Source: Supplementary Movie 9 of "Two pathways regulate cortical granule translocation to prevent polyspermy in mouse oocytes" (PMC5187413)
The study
The authors film live mouse oocytes during meiosis by confocal microscopy to learn how cortical granules, vesicles whose contents are released at fertilization, move within the cell. They perturb actin, motor proteins and Rab proteins.

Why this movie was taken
It compares a control oocyte (left column) with one expressing MyoVbLT, a dominant-negative tail of the motor myosin Vb (right column, "MyoVb dom neg"; its mCherry tag is not shown). Earlier work showed that myosin Vb powers Rab11a vesicles and drives the dynamics of the cytoplasmic actin network. Top row: merge; middle: GFP-Rab27a, marking cortical granules (green in merge); bottom: SNAP-Rab11a, marking Rab11a vesicles (magenta in merge). Only part of each oocyte is shown; no label names the cell edge. Yellow arrows were added by the authors to point out some granules. 101 frames, about 2.15 s apart by the printed clock (mm:ss), 00:00 to 03:35. Scale bar 5 µm.

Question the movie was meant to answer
How do individual cortical granules move in a control oocyte and in one where myosin Vb is inhibited?

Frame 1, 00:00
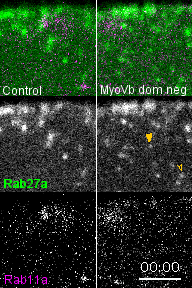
The mouse oocyte stores cortical granules whose contents, released at fertilization, modify the zona pellucida and help block further sperm, so these granules must reach the cortex beforehand. GFP-Rab27a marks them here. Earlier work showed that Rab11a vesicles carry actin nucleators and myosin Vb, so the vesicles organize a cytoplasmic actin network and walk along it toward the plasma membrane. The MyoVb tail should occupy the motor's cargo-binding sites without supplying a motor domain, stalling the vesicles and quieting the network. The experiment asks whether granules depend on that activity, either by riding with Rab11a vesicles or by being carried along by the moving network.

At the start, both oocytes already hold many granules at the cortex: Rab27a forms a dense, patchy layer beneath what is probably the cell edge, where signal drops to black. Others remain as separate spots or small clusters several micrometres deeper, candidates for transport. The arrows pick out two faint deep granules in the inhibited oocyte. Rab11a is sparse and noisy, with a loose accumulation below the cortex in each cell and small foci deeper, so overlap with individual granules is hard to judge. Having cortical granules in place does not show that the inhibitor failed, since they may have arrived before it acted; one frame says nothing yet about movement.

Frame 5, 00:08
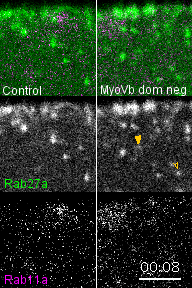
A control Rab11a vesicle moves near the cortex and appears to draw a cortical granule along with it, whereas Rab11a signal in the inhibited oocyte holds its place. The control's Rab11a focus slides nearly 2 µm parallel to the cell edge in 8 s, mostly in the first 6 s, as expected of a motor-driven vesicle. It starts at the inner end of a Rab27a column. That end swings round with it, and a Rab27a granule detaches and travels about 1.6 µm beside the focus by 00:06, then lags behind at 00:08. Shared transport is therefore plausible, although the granule lies at the edge of the focus rather than under it, so a common push on both remains possible. The inhibited oocyte's looser accumulation stays put, consistent with a blocked motor, though one cluster per cell is thin evidence.

Deeper control granules mostly shift by well under a micrometre, and one elongated cluster loosens and rounds up. Myosin Vb inhibition does not freeze every granule: the one under the authors' filled arrow sinks about 0.6 µm by 00:04, then moves sideways by roughly 1.5 µm, while the other marked granule shifts slightly and stops. Neither heads steadily for the cortex. Another inhibited granule becomes compact and brighter in place, probably by entering the focal plane.

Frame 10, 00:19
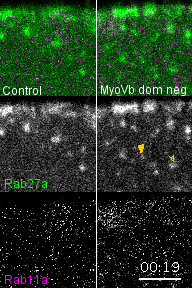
Granules still move in both oocytes, so blocking myosin Vb has not immobilized them, but it appears to have weakened their motion: between frames, about 2 s apart, a deep granule typically shifts about 0.24 µm in the control and about 0.13 µm in the inhibited oocyte. In the control, a deep Rab27a granule climbs about 1.2 µm toward the cortex in uneven steps, with a quick hop, a slight setback, then a slower advance, as if carried by an intermittently moving vesicle or actin network. Rab11a is too noisy there to show a partner.

In the inhibited oocyte, the granule under the filled arrow drifts about 1 µm deeper, away from the cortex. The one under the open arrow moves outward, retreats, then moves outward again, ending roughly 1 µm nearer. This back-and-forth suggests residual network fluctuation or diffusion rather than sustained transport.

The control's Rab11a focus stops sliding and fades almost into noise by 00:19, through dispersal or loss of focus, while the inhibited accumulation stays put, consistent with stalled vesicles. The inhibited oocyte's bright cortical clusters also hold their positions, whereas the control's cortical patches rearrange.

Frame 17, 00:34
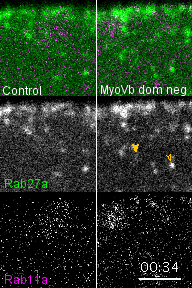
Granules in the inhibited oocyte now behave like cargo that jiggles without being carried anywhere. The one under the filled arrow moves sideways, then outward, then reverses on both axes, ending less than 1 µm from its start with no gain toward the cortex. The one under the open arrow stays within a few tenths of a micrometre and brightens, probably by settling into focus. Such reversals fit weak network fluctuation or diffusion.

In the control, one deep cluster stretches, dims and disappears within about 6 s, most likely by leaving the focal plane, so its direction is unknown. Two others shift only slightly, so control granules also pause.

The inhibited cortex is not static, as the last note implied: from about 00:25 a Rab27a patch bulges inward, while the granule beneath it stays put. Control Rab11a reappears as a broad, loose cloud, so its earlier fading was probably partly noise or focus; the inhibited accumulation persists in nearly the same place, still consistent with stalled vesicles.

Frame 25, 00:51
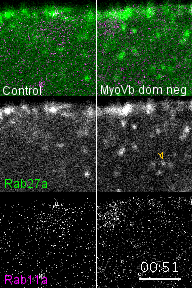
Control granules still cover ground in bursts, but not always outward. One Rab27a cluster slides obliquely away from the cortex by about 2 µm between 00:34 and 00:40, then stretches and fades, as if pulled along by a moving network or vesicle and carried out of focus. A second granule lies on its path, so the last hop could be an exchange of identity. Another climbs roughly 1 µm outward and slips partly back.

The inhibited oocyte also moves granules: the one under the filled arrow travels about 1.4 µm sideways by 00:43 and becomes indistinguishable from a neighbouring cluster. The granule under the open arrow dims from 00:40, then steps about 1 µm sideways among faint spots by 00:49, making its identity less certain. Neither gains lasting ground toward the cortex, so residual network motion or diffusion remains plausible.

Control cortical patches condense into brighter spots, and a small Rab11a focus stays at one of them from about 00:38 to 00:51, strongest at 00:40 and 00:51. Its persistence makes a chance touch less likely; a vesicle docked at a gathering group of granules would look like this. The inhibited cortical bulge flattens back, so that cortex remodels too, while its Rab11a accumulation loosens but stays in place.

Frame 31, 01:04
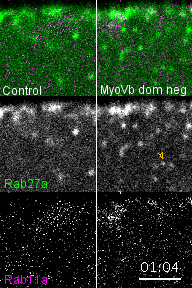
Granules in both oocytes stay local over these 13 s, but those in the inhibited oocyte are quieter: a granule typically shifts about 0.11 µm between frames there and about 0.21 µm in the control. A control Rab27a granule a few micrometres below the cortex sharpens from a diffuse haze by 00:53, probably by moving into the focal plane, then wavers by about half a micrometre without net outward progress. A deeper one holds until 00:55, slides roughly 0.6 µm sideways by 01:00, then pauses, consistent with a brief push from the network or a motor.

In the inhibited oocyte, the granule under the open arrow and the two just beneath the bright cortical cluster barely move. A neighbour nevertheless steps nearly 1 µm sideways, mostly around 00:55, and a deeper cluster stretches into two adjoining parts, so some local motion survives.

The Rab11a focus at the control's cortical patch fades around 00:58. Below it, Rab11a forms a broad cloud that stays roughly in place in the control too, so a stationary accumulation alone is weak evidence for a stalled motor.

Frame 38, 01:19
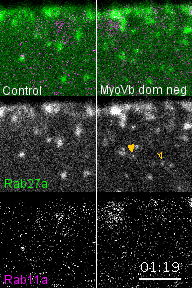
Control granules now show some directed-looking movement, but along the cortex rather than toward it. A hazy Rab27a cluster shifts sideways by about 0.7 µm within the first 2 s, wavers, then condenses by 01:19, about 1 µm from its start; a network push plus movement into focus would explain both. The brighter granule above it stretches but travels only a few tenths of a micrometre. A deep granule comes into view at 01:15, and at 01:19 a compact Rab11a focus coincides with it. That fits an associated vesicle, but one noisy frame cannot establish shared transport.

In the inhibited oocyte, the two-part cluster promptly recompacts. The filled arrow returns beside it at 01:13, then follows a faint granule about 1.2 µm sideways as it apparently separates, so short-range mobility survives. The open-arrow granule barely moves and fades. A cortical Rab27a patch extends inward until it meets a nearly stationary granule, so their contact reflects cortical remodelling rather than delivery.

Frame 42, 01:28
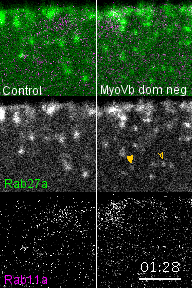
Most granules in the inhibited oocyte now stay within a few tenths of a micrometre, but the one under the filled arrow shows that myosin Vb inhibition leaves some mobility. This faint granule barely moves until 01:21, then goes roughly 1.4 µm deeper, away from the cortex. That fits residual network drift or diffusion, though another motor is possible; other work describes a second cortical granule pathway in mouse oocytes, powered by myosin Va along actin (PMC6531442). The open-arrow granule stays put, and the granule at the cortical extension separates from the patch and rejoins it almost in place.

In the control, two neighbouring granules move oppositely, one about 0.6 µm outward and the other about 0.4 µm inward, so local pushes probably differ over short distances. A deep granule slides sideways, then fades by 01:28, while a hazy one enters view and sinks about 0.9 µm, suggesting movement through the focal plane.

Rab11a signal reappears at or beside the control granule noted at 01:19, clearly in three of the four later frames and always at nearly the same spot while the granule wavers around it. This strengthens the case for an associated vesicle, though neither travels, so no shared transport is shown.

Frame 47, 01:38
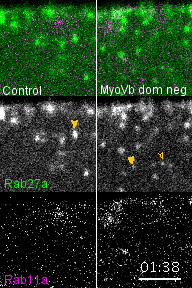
A control granule now travels together with Rab11a signal, the movie's best evidence so far for shared vesicle transport. At 01:30 a Rab11a focus appears about 2 µm away from the resting site, while the Rab27a granule blurs into a haze trailing about 1 µm behind it. By 01:32 the granule has caught up, about 2.4 µm from where it started, and by 01:34 it has gone obliquely deeper, nearly 3 µm in about 6 s, with the focus overlapping or just beside it. A vesicle leading and a granule following is what towing would look like, and it makes chance overlap less likely. The granule moves farther by 01:36, dimming as the focus also fades. Its inward direction shows that such transport need not be outward on every run. Another deep control granule climbs roughly 1.5 µm toward the cortex, mostly after 01:32, then fades; the newly arrowed one barely moves.

In the inhibited oocyte, a Rab11a focus is clear by 01:34 just beneath a sharpened granule, but both stay nearly in place. Both arrowed granules also hardly move. This is consistent with vesicle association persisting without effective myosin Vb drive, though control granules pause too.

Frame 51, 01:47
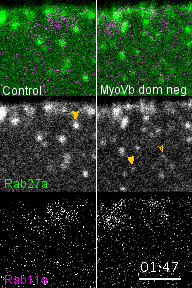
Outward transport is now clearest in the control. The arrowed Rab27a granule, nearly still in the last interval, climbs about 1.1 µm toward the cortex in 9 s, gaining ground in every frame with only a near-pause around 01:43. Such persistence suggests a motor-driven vesicle or moving actin network rather than diffusion. The granule ends beside the broad subcortical Rab11a cloud, but no distinct focus accompanies it, so its carrier is unresolved. Other control granules stay put, including the bright deep one, while a hazy deep cluster shifts and reshapes.

The inhibited oocyte blurs the contrast: the filled-arrow granule barely moves, but the very faint open-arrow one steps roughly 0.9 µm outward after 01:41. Residual network motion could do this, or inhibition may be incomplete. A subcortical granule and the patch above it close up, mainly as the patch's tip moves inward. The Rab11a focus beneath the stationary granule is gone by 01:41, so the lasting association the last note suggested is weakly supported.

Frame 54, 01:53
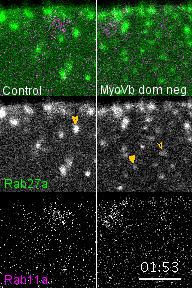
A control granule takes another abrupt inward run just after meeting Rab11a signal. The Rab27a granule holds still until 01:51, then drops about 1 µm deeper in one 2 s step and blurs. A Rab11a focus touches it at 01:49 and overlaps it at 01:51, suggesting that a vesicle may have engaged it before the move. The focus is not discernible afterwards, however, so shared travel is not shown.

The arrowed control granule sinks back about 0.4 µm by 01:51 and stops there, giving up over a third of its recent gain, so the persistent outward transport in the last note did not continue to the cortex. Below it, the hazy cluster separates into two granules, the lower one sharpening as it probably enters focus.

In the inhibited oocyte, the filled-arrow granule barely moves and the open-arrow one first shifts slightly outward, then wavers, while a neighbour edges about 0.6 µm sideways. The cortical patch reaches the granule beneath it at 01:49, then withdraws, with the granule itself staying nearly in place.

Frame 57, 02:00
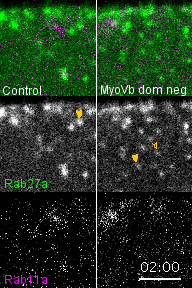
Control granules resume moving outward, and two neighbours now do it together. The arrowed Rab27a granule regains the ground it lost and more, climbing nearly 0.9 µm toward the cortex with some sideways slip, slowest around 01:58 but never reversing. The dimmer granule beside it fades at 01:56, then reappears about 1 µm farther along in the same outward, sideways direction, and the two end almost side by side. Such parallel motion suggests a shared push from a moving actin network, although separate motor runs could look alike.

Deeper in the control, the two granules that had separated close back into one elongated cluster as a Rab11a focus overlaps them at 01:58 and 02:00. This fits a vesicle linking them, but the cluster hardly travels.

In the inhibited oocyte, the filled-arrow granule moves about 0.4 µm. The open-arrow one steps roughly 0.7 µm sideways without approaching the cortex, so some mobility remains without outward progress.

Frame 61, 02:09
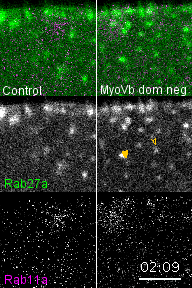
The control oocyte now delivers a cortical granule to its destination, which the earlier bursts had not achieved. The arrowed Rab27a granule travels about 1.7 µm obliquely outward, mostly by 02:04, and reaches the cortical layer, where it brightens beside or within an existing patch. It then holds nearly still through 02:09, as expected if it has been captured there, although overlap with the patch makes the exact endpoint uncertain. No distinct Rab11a focus accompanies it, so its carrier stays unresolved. Its neighbour is left behind and slips slightly deeper, so the shared push suggested in the last note did not last.

Deeper in the control, a Rab11a focus appears beside the elongated cluster at 02:04 but soon disperses, and the cluster dims with little travel.

Inhibition still permits movement: the faint filled-arrow granule slides about 1.5 µm, mainly sideways after 02:02, ending beneath a neighbour that has compacted and brightened in place. The open-arrow granule barely moves. Neither reaches the cortex.

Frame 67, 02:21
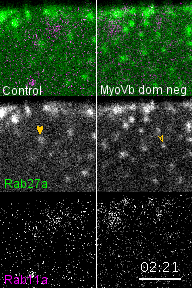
Transport in the control is still bidirectional: a newly arrowed faint Rab27a granule just beneath the cortical layer drifts about 1.4 µm away from it. It covers most of that distance by 02:17, then wavers, and no distinct Rab11a focus accompanies it, so a moving actin network or an unseen vesicle could be carrying it. Its neighbours hardly travel. One sharpens by 02:11, holds, then fades, probably by leaving the focal plane.

A compact Rab11a focus appears deep in the control by 02:13, peaks at 02:15, then dims nearly in place. It has no obvious Rab27a partner, though the label partly hides the site. Control Rab11a vesicles can therefore also pause, so stillness alone is not a signature of inhibition.

In the inhibited oocyte, the bright granule that the filled arrow had joined stretches to about 1 µm by 02:17 and recompacts without travelling, perhaps two granules jostling together. The open-arrow granule moves about 0.9 µm, mainly sideways and about half of it in the last step, gaining little toward the cortex.

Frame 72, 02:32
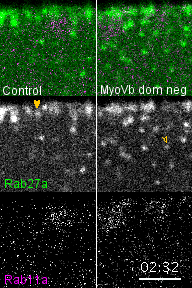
The control delivers a second granule toward the cortex, in the movie's clearest outward run so far. The arrowed Rab27a granule, which had been drifting inward, hardly moves until 02:24, then covers about 3 µm almost straight outward by 02:30, roughly 0.5 µm/s without a reversal. It stops at the cortical layer and stays there at 02:32, though captured granules cannot yet be told from paused ones. Such a sustained run suits a motor-driven vesicle or a flowing actin network better than diffusion. No clear Rab11a focus rides with it, so the carrier remains unresolved. A nearby granule brightens almost in place, so any pull was local, and another granule sharpens into view near the run's starting point.

In the inhibited oocyte, the open-arrow granule shifts only about 0.5 µm sideways. A deeper cluster stretches into an oblique streak by 02:30, then shortens around the same centre, while two subcortical granules close up. Granules there still jostle, but none makes a comparable outward run.

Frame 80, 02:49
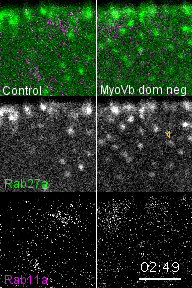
The control's cortical layer appears to retain the delivered granule. The arrowed Rab27a granule pauses until 02:34, shifts a few tenths of a micrometre farther outward and merges with the layer by 02:39. A neighbouring patch condenses and brightens by 02:47, perhaps incorporating it, although a patch in the inhibited cortex brightens too, so this may be independent local clustering or focus. Another control granule creeps about 1.4 µm outward over the whole interval while fading, a slow advance in small steps that fits a gently shifting network better than a motor run; its brighter neighbours only waver.

Deep in the control, a compact Rab11a focus appears at 02:43 and seems to move about 2 µm obliquely outward by 02:49, as expected for myosin Vb-driven transport. No Rab27a granule coincides with it, though one comes into view about 2 µm deeper at 02:49. A second focus nearby makes its identity uncertain.

In the inhibited oocyte, the two granules that had closed up separate to about 1.1 µm, and the oblique cluster compacts then stretches again in place. The open-arrow granule drifts slightly backward, then about 1 µm sideways and slightly outward after 02:43, so weak mobility persists without delivery.

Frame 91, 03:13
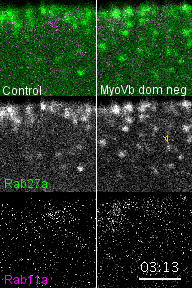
A Rab11a vesicle in the control now makes a sustained outward journey, strengthening the motor-driven movement suspected in the last note. The compact focus climbs roughly 4 µm obliquely toward the cortex between 02:54 and 03:09, fastest at the start and averaging about 0.3 µm/s, then vanishes into noise by 03:13. A Rab27a granule 1.5 to 2 µm deeper moves about 0.8 µm outward by 02:54 as if starting along the same way, but it fades by 02:58 and does not follow, so this vesicle travels without an evident granule.

Nearer the cortex, a control granule waits until 02:54, then moves about 1.8 µm outward. It stretches into a column at 02:58, perhaps by meeting a second granule, compacts by 03:04, and joins the cortical layer by 03:09, beside the Rab11a cloud. The neighbouring bright patch dims and spreads, so delivery coincides with cortical remodelling.

In the inhibited oocyte, the open-arrow granule has crept about 2.6 µm outward since 01:41 in a few small steps, so inhibition does not forbid slow outward drift. It now barely moves, still more than 4 µm below the cell edge, then slips about 0.6 µm inward by 03:13. The subcortical pair holds almost still, and the deep cluster separates locally before one part is lost or rejoins. Jostling continues, without visible delivery.

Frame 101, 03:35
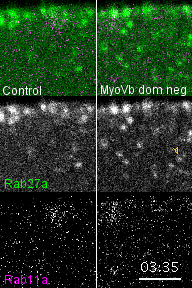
Movement persists under inhibition, and in both directions. The open-arrow granule, nearly still until 03:24, jumps about 1.2 µm sideways and deeper by 03:28, then sinks another 0.7 µm. Meanwhile a granule lying about 1 µm beneath the cortical layer edges roughly 0.7 µm outward after 03:19 and seems to merge with a patch by 03:28, although a dim remnant means it may partly have left focus. Residual network motion or another motor could drive both. The deep Rab27a cluster stretches and separates by 03:24 into two granules that stay about 1.2 µm apart, while the subcortical pair barely moves.

In the control, a string of Rab27a granules extends inward from the cortical layer, longest at 03:24, then draws back into a compact granule near the layer, as if moved by a locally shifting network. The bright deep granule gains only about 0.5 µm outward. A likely single Rab11a focus moves about 3.3 µm obliquely inward from 03:17 to 03:30 without an evident granule, so Rab11a vesicles also travel both ways.

Overall, both oocytes show pauses and bidirectional movement, but granules in the inhibited one typically shift only half as far, about 0.19 µm against 0.37 µm in 9 s, and outward runs of about 2 to 3 µm that end at the cortex occur only in the control. This fits a contribution from myosin Vb, though one oocyte per condition cannot establish it; the granules' carrier remains unresolved.

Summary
Cortical granules must gather beneath the oocyte membrane before fertilization. Other work describes two routes: myosin Va moving granules along actin, and granules hitchhiking on Rab11a vesicles (PMC6531442), which myosin Vb carries outward (PMC5021521). Both oocytes begin with a Rab27a-rich cortical layer and scattered deeper granules. Control granules alternate pauses with bursts in either direction. One moves about 1.6 µm beside a Rab11a focus along the cortex (00:00–00:06), and one runs nearly 3 µm inward behind and then with a Rab11a focus (01:30–01:34). Another advances, slips back, then reaches the cortical layer around 02:04. A third covers about 3 µm outward between 02:24 and 02:30 and merges with the layer by 02:39; a fourth joins by 03:09. A Rab11a focus also climbs roughly 4 µm outward (02:54–03:09), without an evident granule. In the inhibited oocyte, granules shift about half as far; a few still make steps of 1–2 µm, mostly sideways or inward, and the marked ones never reach the cortex. Cortical patches reshape in both oocytes.

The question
Largely answered for these two cells. Myosin Vb inhibition reduces movement without abolishing it. A granule's typical displacement in about 9 s is 0.37 µm in the control and 0.19 µm in the inhibited oocyte, and its step between frames is smaller in nearly every interval, even among granules of similar brightness. Outcome differs too: sustained outward runs that end at the cortical layer appear only in the control (02:00–02:04, 02:24–02:39, 02:54–03:09). Most control motion is nevertheless undirected, with outward and inward displacements about equally common, as expected if myosin Vb mainly keeps the actin network and its vesicles in motion and directed runs are rare. Inhibition leaves slow movement: the open-arrow granule creeps about 2.6 µm outward (01:41–02:47), then goes deeper (03:24–03:35), and one subcortical granule seems to merge with the layer (03:19–03:28). One oocyte per condition, a single focal plane and faint granules limit the comparison. Noisy Rab11a leaves open whether vesicles carry the delivered granules, the network moves them, or myosin Va does.

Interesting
1. Control granules and a probable Rab11a focus also run inward (01:30–01:34, 03:17–03:30). Actin filaments of mixed polarity, network flow or another motor could explain this. The granule run is fairly certain, the focus's identity less so. Volumetric tracking with labelled actin, then acute actin or microtubule disruption, would separate these.

2. The delivered control granules carried no visible Rab11a focus. Another movie from this study is presented as showing a granule riding a Rab11a vesicle to the cortex, and a second as showing Rab11a-independent delivery, so both routes exist in other oocytes. Here the runs could be myosin Va-driven, yet they were absent when myosin Vb was inhibited, perhaps because both motors need the same active network, or by chance in so few granules. Comparing myosin Va and Vb tails, alone and together, with many tracked granules would tell. Confidence in the missing Rab11a is moderate, because the channel is noisy.

3. Rab11a forms a loose cloud below the cortex that persists in both oocytes, and a Rab11a focus stays at a condensing cortical patch in the control for about 20 s (00:38–00:58). The cloud could be a recycling compartment and the focus a docked vesicle. Their persistence is fairly certain, their roles a guess. Photobleaching recovery and co-labelling with endosome markers would test turnover and identity.

4. Cortical Rab27a patches bulge, retract and condense even under inhibition (00:25–00:51, 01:49–01:53), so cortical rearrangement may need less myosin Vb than transport does. Confidence is moderate because focus changes could contribute. Faster three-dimensional imaging with a membrane marker, with and without cortical actin disruption, could test this.

